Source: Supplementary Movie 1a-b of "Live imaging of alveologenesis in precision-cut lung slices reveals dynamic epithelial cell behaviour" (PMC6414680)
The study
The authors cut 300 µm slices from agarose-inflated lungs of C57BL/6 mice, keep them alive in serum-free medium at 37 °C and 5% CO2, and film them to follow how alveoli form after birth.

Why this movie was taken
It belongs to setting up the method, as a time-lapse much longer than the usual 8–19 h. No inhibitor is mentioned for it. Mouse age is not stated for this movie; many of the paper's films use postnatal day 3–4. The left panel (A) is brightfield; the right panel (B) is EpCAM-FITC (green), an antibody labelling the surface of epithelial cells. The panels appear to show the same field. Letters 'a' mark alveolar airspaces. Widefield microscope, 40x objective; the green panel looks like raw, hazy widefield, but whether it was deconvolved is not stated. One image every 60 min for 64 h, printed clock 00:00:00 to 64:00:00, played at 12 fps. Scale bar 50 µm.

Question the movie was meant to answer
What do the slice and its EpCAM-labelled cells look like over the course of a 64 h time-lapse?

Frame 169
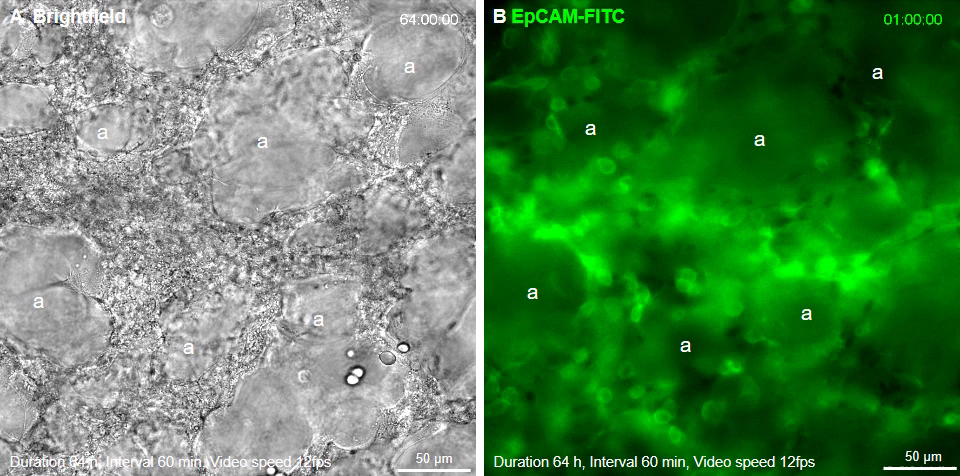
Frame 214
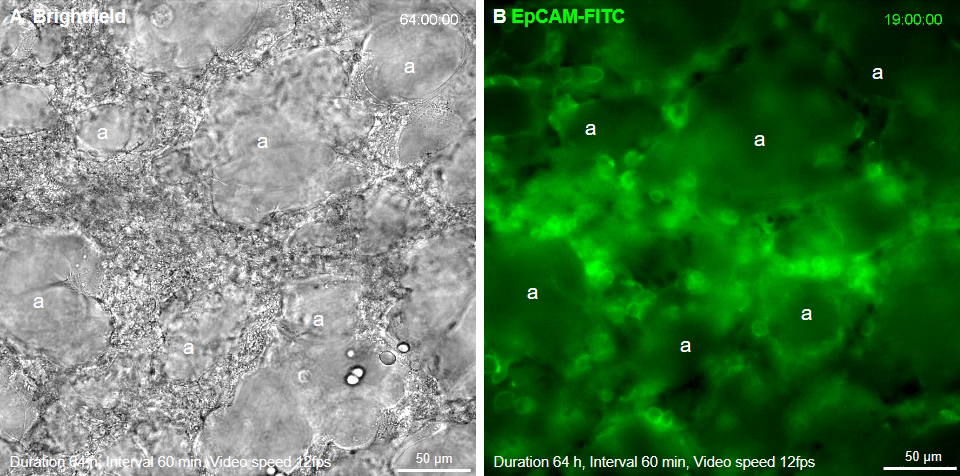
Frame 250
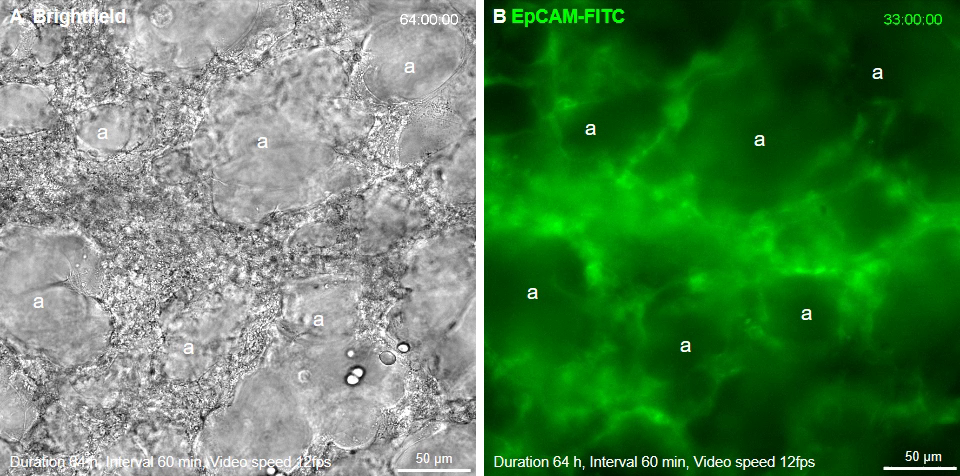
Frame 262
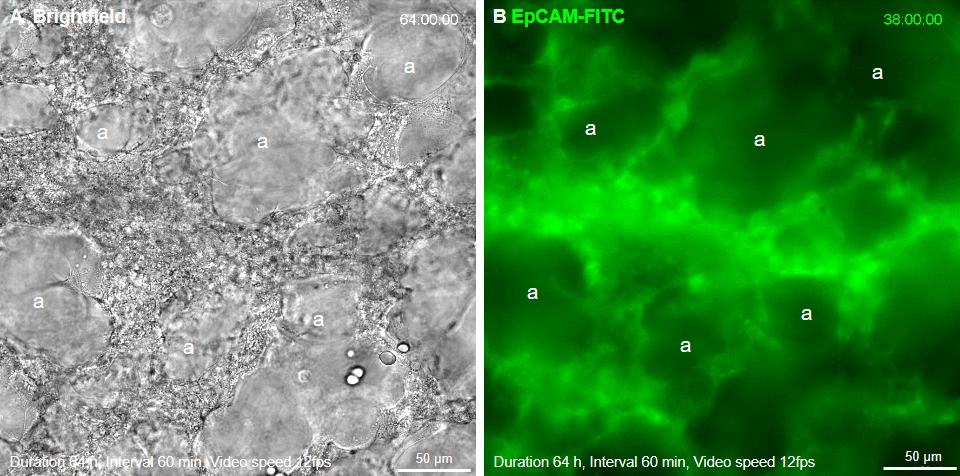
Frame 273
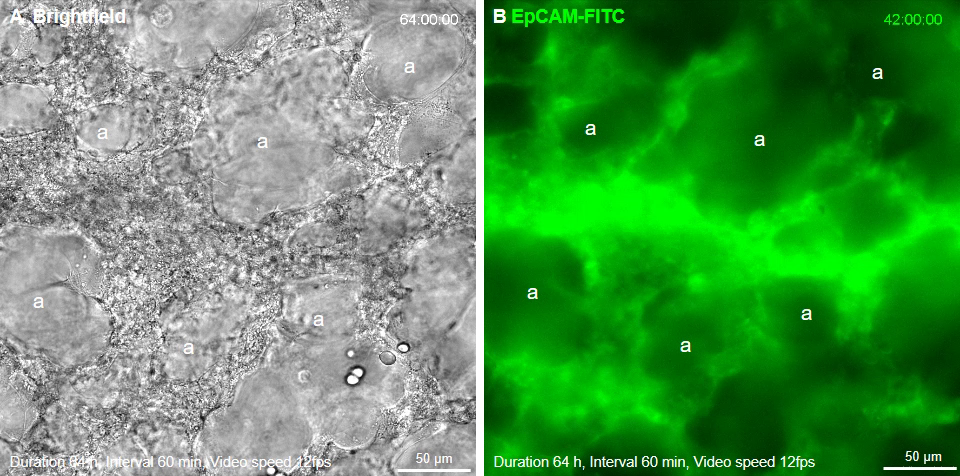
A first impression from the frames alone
Small dark voids in the EpCAM haze become conspicuous before the arrest, then all vanish within a few hours. Seen: sharp dark specks, smaller than the labelled rings, are few early, clearer by 15-24 h and numerous at 28 h (frame 237). They are gone by 32 h (frame 247), when haze has risen. Inference: they may be unlabelled cells or vacuoles that exclude antibody, or red cells that absorb light. Their disappearance fits loss of membrane integrity, with antibody entering or pigment dispersing. Their growing visibility before the arrest could be an early sign of injury, such as vacuoles or condensed cells, or unlabelled immune or red cells gathering. They act as an unintended negative-contrast viability signal that the staining was not designed to give.

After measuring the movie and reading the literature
Dark cell shadows vanish when lung slice dies
In a 64-hour film of one baby-mouse lung slice, about a hundred tiny dark spots, possibly trapped red blood cells, stay visible in the fluorescent picture until hour 28 and then almost all fade within about three hours, as the tissue stops changing in the ordinary light picture.

What decides cell identity is missing: no red-cell marker, no impermeant dye, no z-stack, no second long film. What follows rests on one field of one P3 slice.

The dark voids and their loss are real. Specks about 5.6 um wide sit in the walls and thick parenchyma (1, 19, 20). Counted by contrast they number 105 at 27 h, 98 at 28 h, then 50, 4, 1 and 0 (19). Adding the measured haze to the 27 h picture does not remove them, and an amplitude count that ignores haze falls from 147 to 15 while bright spots keep 122 of 204 (18, 19). Sideways drift is below a pixel (9). The loss is not perfectly synchronous: 22 of 32 deep voids were last dark by 30 h, and 10 lagged (18).

The earlier increase is not secure. Contrast counts rise from about 60 to about 110, but the amplitude count does not, while the haze fades by almost a third (5, 18, 19). About 70 voids are there at time zero. I do not accept it as an early sign of injury or of gathering cells.

Until 29 h the voids lie on dark bodies in brightfield, and both fade in step (19, 31). Some results speak against a clean story. Brightfield bright spots fall as much as dark ones (31), contrast-normalised green bright spots fall too (5), and amplitude-counted dark spots climb again to 78 at 60 h, unmatched to earlier places (18). A small plane shift is therefore not excluded, though it is unlikely to remove dark spots so selectively.

In Movie 2, another slice with a nuclear dye, few green voids have a nucleus nearby: 8% of 299 against 16% by chance, but the gap is small later (10% against 12%, 5% against 8%), and 18% of voids there are bright in the nuclear channel (20, 31). Red cells left in capillaries are the best single candidate, about even odds; other unlabelled cells are likely in the mix. PECAM films could not settle it (32, 33).

The medium held EpCAM-FITC throughout (21), so an intact unlabelled cell should cast a shadow and lose it on lysis. This fits the first reader's idea of membrane failure, as inference; antibody entry was not measured.

The authors already report non-viability after about 21-24 h and almost no MTT signal at 64 h (3, 11). Loss of shadow in lysed structures is published in brain (37). What is left is a small new example: in this field the shadows last to 28 h, then mostly go within about three hours. Ter119, an impermeant dye, refocusing and an unlit control would decide.

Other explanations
1. Other unlabelled cells (endothelial, stromal, immune) excluding antibody, then permeabilised: about 0.35. For: the same shadow and loss are expected; some Movie 2 voids are far-red bright (20). Against: few voids have a nucleus nearby (31), small size, BF darkness.
2. Vacuoles or condensed cells formed by injury: about 0.07. For: contrast count rises at 14-26 h. Against: 71 voids at 0 h, dark in BF then; absolute count does not rise (18, 19).
3. Plane shift or settling at 28-30 h: about 0.07. For: BF texture falls for dark and bright alike, and normalised bright spots fall (5, 31); no z-stack to check. Against: on the absolute test 122 of 204 bright spots remain, blur control removes both kinds, little lateral drift (9, 18, 19).
4. Haze, scaling or saturation alone: about 0.01 for the loss (5, 19); it is the simpler account of much of the earlier rise.

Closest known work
Nearest opened: PMC10570379 (Dembitskaya 2023, passages, 37). Same: intact cells are dark shadows in fluorescent extracellular fluid, lysed structures are told from intact ones by grey level, dead or cut cells take up bath dye. Differs: brain, deliberate small dye, confocal or 2-photon. Left as new: only the setting, an antibody bath in a widefield lung slice, and the hour of loss in one field.
PMC6414680 (source, opened): same film, non-viability after 21-24 h reported; voids not described.
PMC11987960 (surfactant haemolysis of isolated erythrocytes; title and opening only): red-cell lysis followed in situ; no tissue.
PMC4390612 (opened): passages said nothing on red-cell shadows; not support. PMC10902105 (shadow imaging review), PMC6838147, PMC11432084: openings only, background.

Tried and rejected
First absolute count returned zeros because the mask excluded every pixel (9); redone (18). Depth trend of voids chosen at 28 h (0.85 at 14 h to 0.48) rejected as selection bias; voids re-detected hourly instead (19). Haze, saturation and lateral drift rejected as causes of the loss (5, 9, 19); blur disfavoured, not excluded, without a z-stack. Reading the late dark patches as returning voids: rejected at 64 h (19), not checked at 55-60 h. Vessel placement by PECAM: untestable by eye (32, 33). Haemoglobin absorption alone as the source of darkness: not claimed.

